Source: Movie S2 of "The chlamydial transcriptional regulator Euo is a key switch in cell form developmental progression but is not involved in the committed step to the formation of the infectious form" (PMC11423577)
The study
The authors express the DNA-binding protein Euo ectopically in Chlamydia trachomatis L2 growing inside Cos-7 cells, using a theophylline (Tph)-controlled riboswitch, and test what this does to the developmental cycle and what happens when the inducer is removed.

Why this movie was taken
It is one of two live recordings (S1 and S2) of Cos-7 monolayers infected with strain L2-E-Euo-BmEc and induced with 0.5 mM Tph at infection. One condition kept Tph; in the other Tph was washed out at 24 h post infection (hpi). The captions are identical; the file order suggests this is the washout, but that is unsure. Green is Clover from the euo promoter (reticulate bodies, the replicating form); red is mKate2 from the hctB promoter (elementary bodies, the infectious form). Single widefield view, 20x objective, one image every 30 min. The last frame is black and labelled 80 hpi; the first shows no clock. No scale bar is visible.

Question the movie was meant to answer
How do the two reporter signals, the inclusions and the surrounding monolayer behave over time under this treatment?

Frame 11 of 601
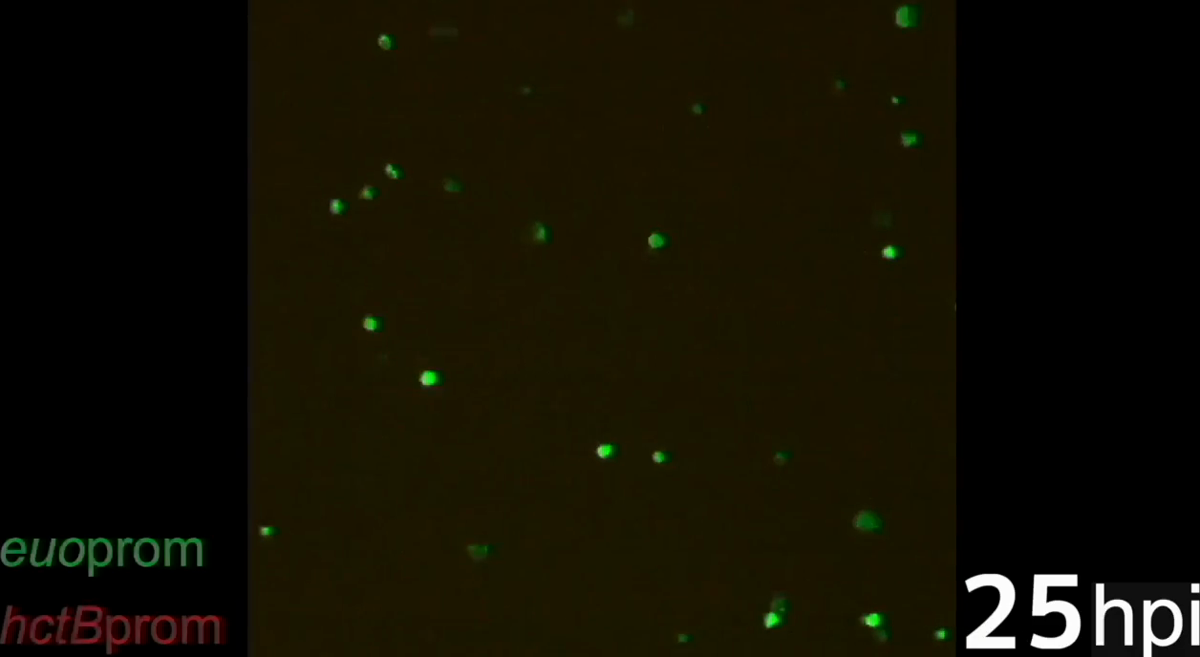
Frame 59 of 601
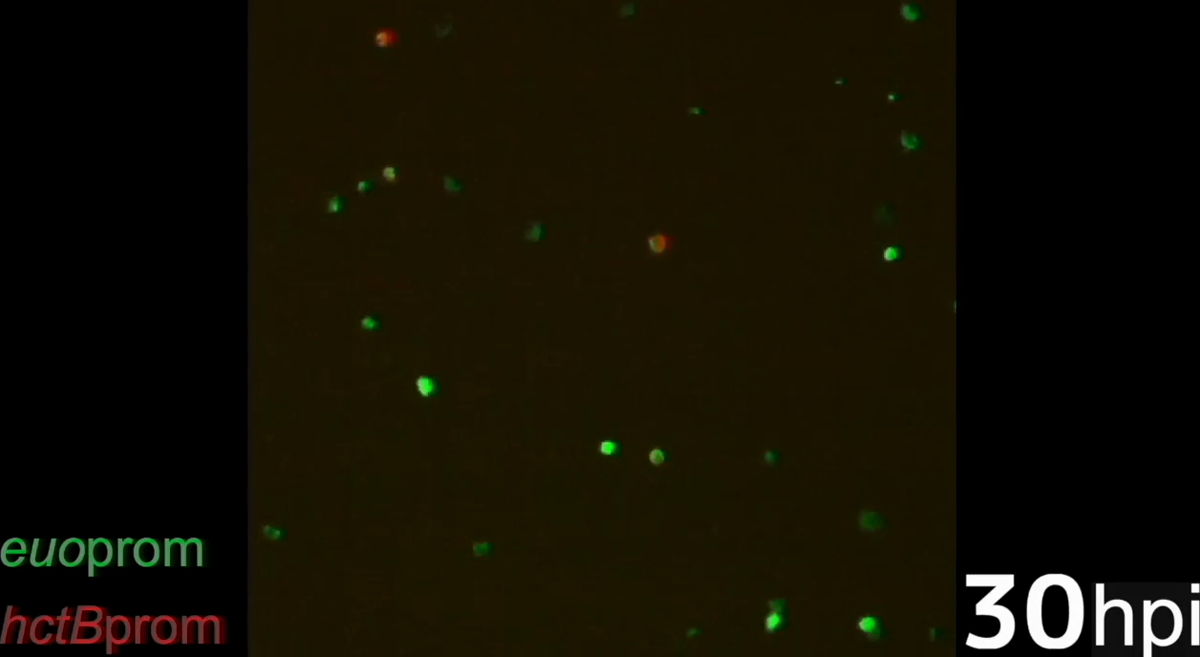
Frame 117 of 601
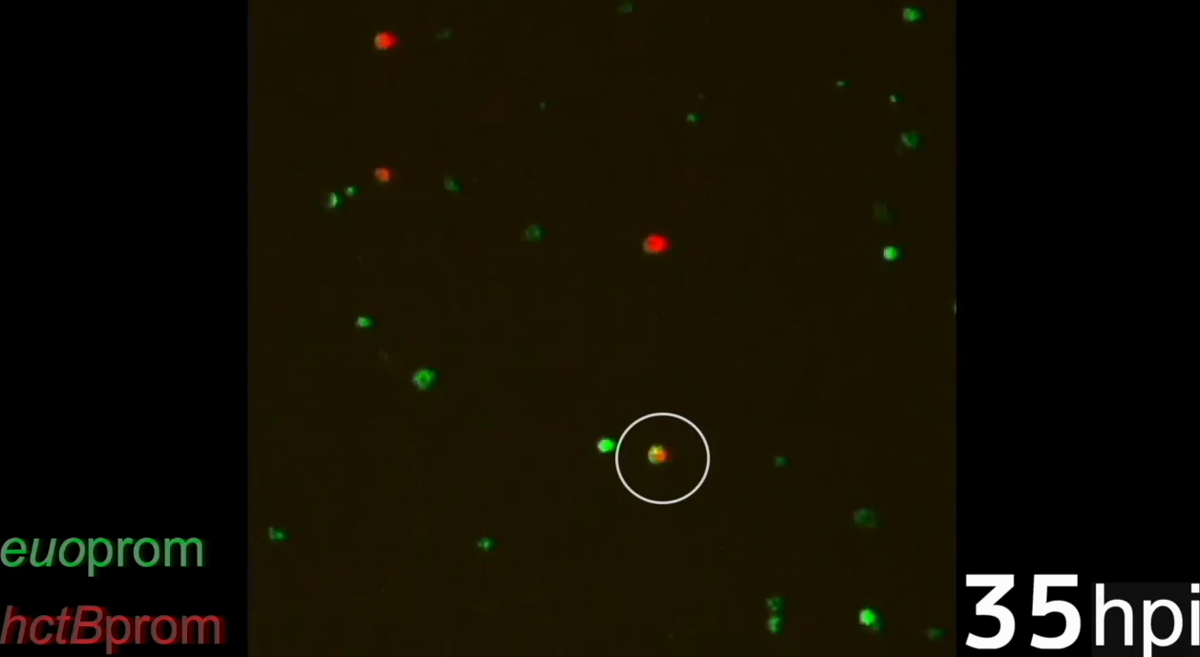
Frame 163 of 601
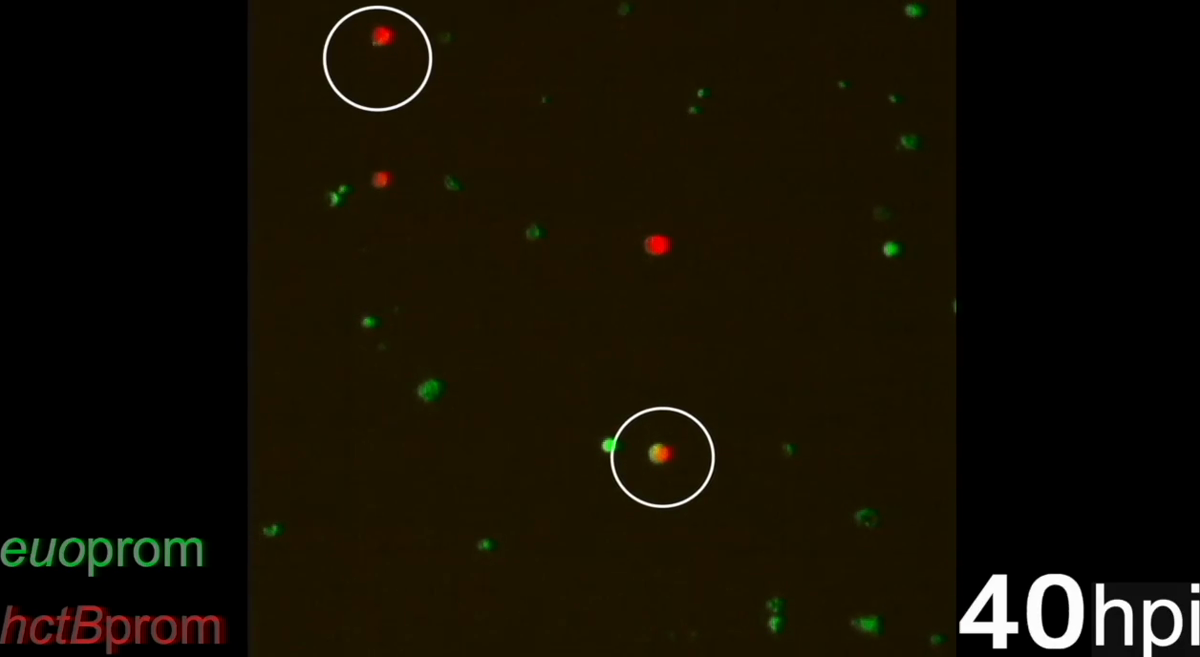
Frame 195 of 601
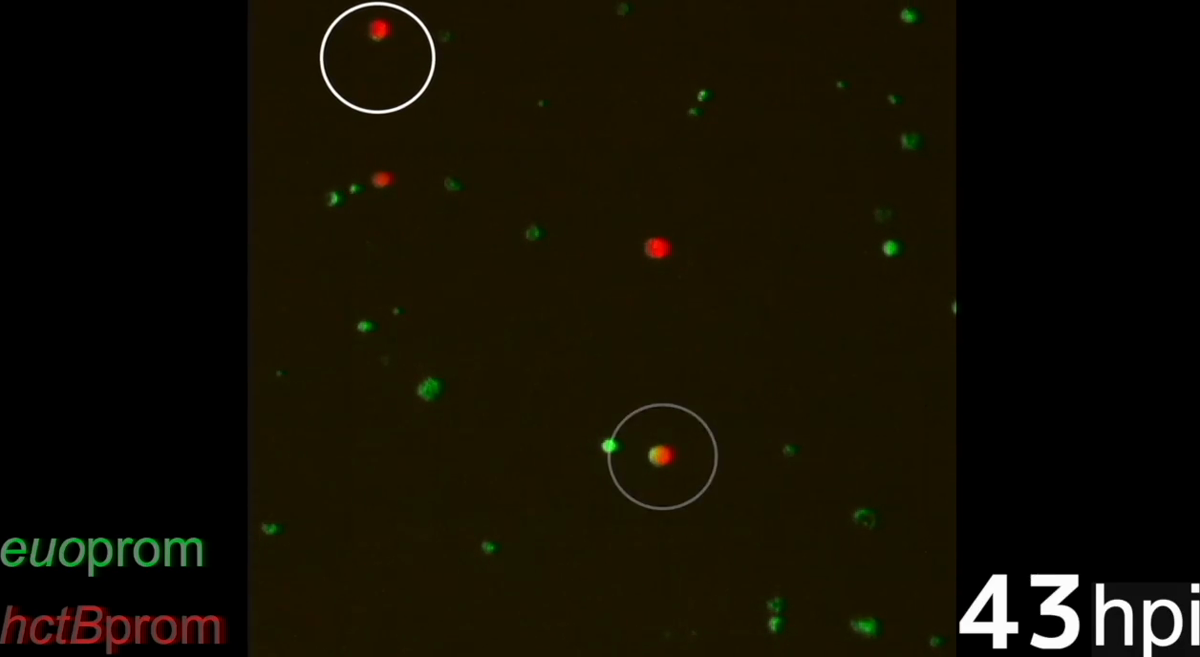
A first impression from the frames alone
Two of three late inclusions arise next to Clover-only bodies that lost signal roughly a developmental lag earlier. Seen: the late spot near the top emerges at about 35-37 hpi beside a body that is bright in the inserted early still (frame 567) but already dim at frame 1. The late spot on the left emerges at about 40-42 hpi close to a Clover-only body that becomes broader and dimmer between frames 11 and 18 (25-26 hpi). Established in other work: euo-driven signal takes about 14 h to become detectable. Inference: a collapsing inclusion with no visible mKate2 may have released a very few infectious bacteria, each founding one inclusion. The earlier notes concluded that Clover-only collapses left no satellites and read the late inclusions as delayed primaries. If this holds, the Euo block was leaky below the mKate2 detection limit, or intermediate forms can infect. The weakness is small number: only two cases, many possible parents, and the third late inclusion has no close neighbour, so chance proximity is a real possibility.

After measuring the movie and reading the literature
Late inclusions near faded ones: closeness fits chance
Three new Chlamydia inclusions appeared late after a drug was washed out, two of them near a fading inclusion, but only 1 of 14 inclusions that faded early had such a close newcomer, so chance and clustering can explain the closeness and parentage is unproven.

The test that matters most for this claim came out weak. Of 14 inclusions that faded before frame 1, only 1 has a late inclusion within 28 px and 2 within 60 px; counting later losses, 2 of 20. Against random positions the closeness gives P=0.23 for early losses and 0.026 only after widening the set post hoc. Inclusions are clustered anyway, which alone gives 0.09. The experiments that could prove parentage (blocking re-entry at washout, replating at 24 hpi under Tph, replicate fields) cannot be run from these files.

The late inclusions themselves are real: 3 of 3 grow steadily from about 36, 40 and 41.5 hpi, doubling in 1.6-1.9 h, like 11 of 12 plaque satellites. No precursor is detectable at any of the three sites where the same measure sees a known faint body. One silent bacterium would still be missed.

The top spot lies 19 px from a body that was bright in the early still and dim in frame 1. The left spot's neighbour loses about half its Clover by 28 hpi, then partly recovers, so it is not a clean collapse. The edge spot has no near loss.

Two further measurements go against a simple secondary-infection reading. The only usable burst gives satellites after 9 h, dating the three infections to about 27-32.5 hpi, later than the neighbours' losses. And 3 of 3 late spots redden 16-18 h after onset, whereas only 1 of 8 satellites followed that long does so in the tracked measure, although by eye more do. My earlier statement that reddening matched is withdrawn.

The Tph-kept movie has no comparable spot among about 40 bodies, but 3/32 against 0/40 is P=0.08, and heparin in the medium may differ too.

The paper already reports lysis of about 35% within 3 h of washout (Fig S3) and plots rare hctBprom+ cells at 24 hpi under Tph (Fig S2B) and a small infectious yield at 48 hpi (Fig 4C). A leak is thus plausible and largely known. What remains is three isolated late inclusions in one field.

My reading: scarce infectious bacteria freed around washout (about 45%), then delayed primaries and heparin-held inoculum (about 22% each). Release, entry, parentage and cell form are untested.

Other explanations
(1) Delayed primary inclusions, silent until Tph removal, about 22%. For: positions no better than chance; onsets 12-17 h after washout; Euo-FLAG is gone within 2 h of washout (Fig 7B); reddening unlike most tracked satellites. Against: the other primaries made Clover freely under Tph; timing is uniform in untreated cells (PMC7567582); no precursor, though a single silent bacterium would be invisible.
(2) Inoculum held outside by heparin and entering at the medium change, about 22%. For: Methods give 1 mg/mL heparin after infection "to lower reinfection" and pump washout; explains an empty S1 and the isolated edge spot. Against: cells were washed after a 15 min inoculum; survival for 24 h is needed; heparin content of the washout medium is not stated.
(3) Carry-over from outside the field or in pumped medium, about 8%. Not testable here.
(4) Transfer of a reticulate body through a membrane bridge, about 2%. Reported in HEK293 cells up to 50 um, under heparin (PMC9769577); no scale bar, no bridge visible.
(5) Artefact, about 1%: 3 of 3 spots grow steadily and stay in place; a cut right-edge object was not counted.
Any of these is compatible with the observed closeness.

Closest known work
Nearest: the source, PMC11423577 (opened): lysis at washout, a small leak of hctBprom+ cells and IFU under Tph, plaques after red inclusions burst. What is left as new is only 3 isolated late inclusions in one field, before the plaques, with no proven parent. PMC10653925 (opened): Euo overexpression cuts progeny more than 10-fold, a population assay without live fates. PMC7567582 (opened): single-inclusion reporters, uniform onset, EBs from about 20 hpi, warning that lysis and reinfection confound late data; no Euo block. PMC9769577 (opened): RB transfer by nanotubes under heparin; different route. PMC5353685 (not opened, abstract only): laser rupture and host lysis.

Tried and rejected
Withdrawn after re-measuring: the statement that late spots redden like plaque satellites (3 of 3 against 1 of 8 followed 18 h or more), with the caveat that by eye more satellites redden. Automatic search for more late spots: f25-33 hits are old faint bodies, f107-257 mostly drawn circles, f253 on mostly plaque satellites. Right-edge object rejected: cut by the border, faintly present in f1. S1 hits are circle edges, inclusion fragments or moved old bodies. The central burst could not calibrate the lag: its Clover drops only 3-4 h before its first satellites; the 9 h lag rests on n=1 burst. The reader's 14 h lag was not adopted. One movie call failed on a wrong file name.

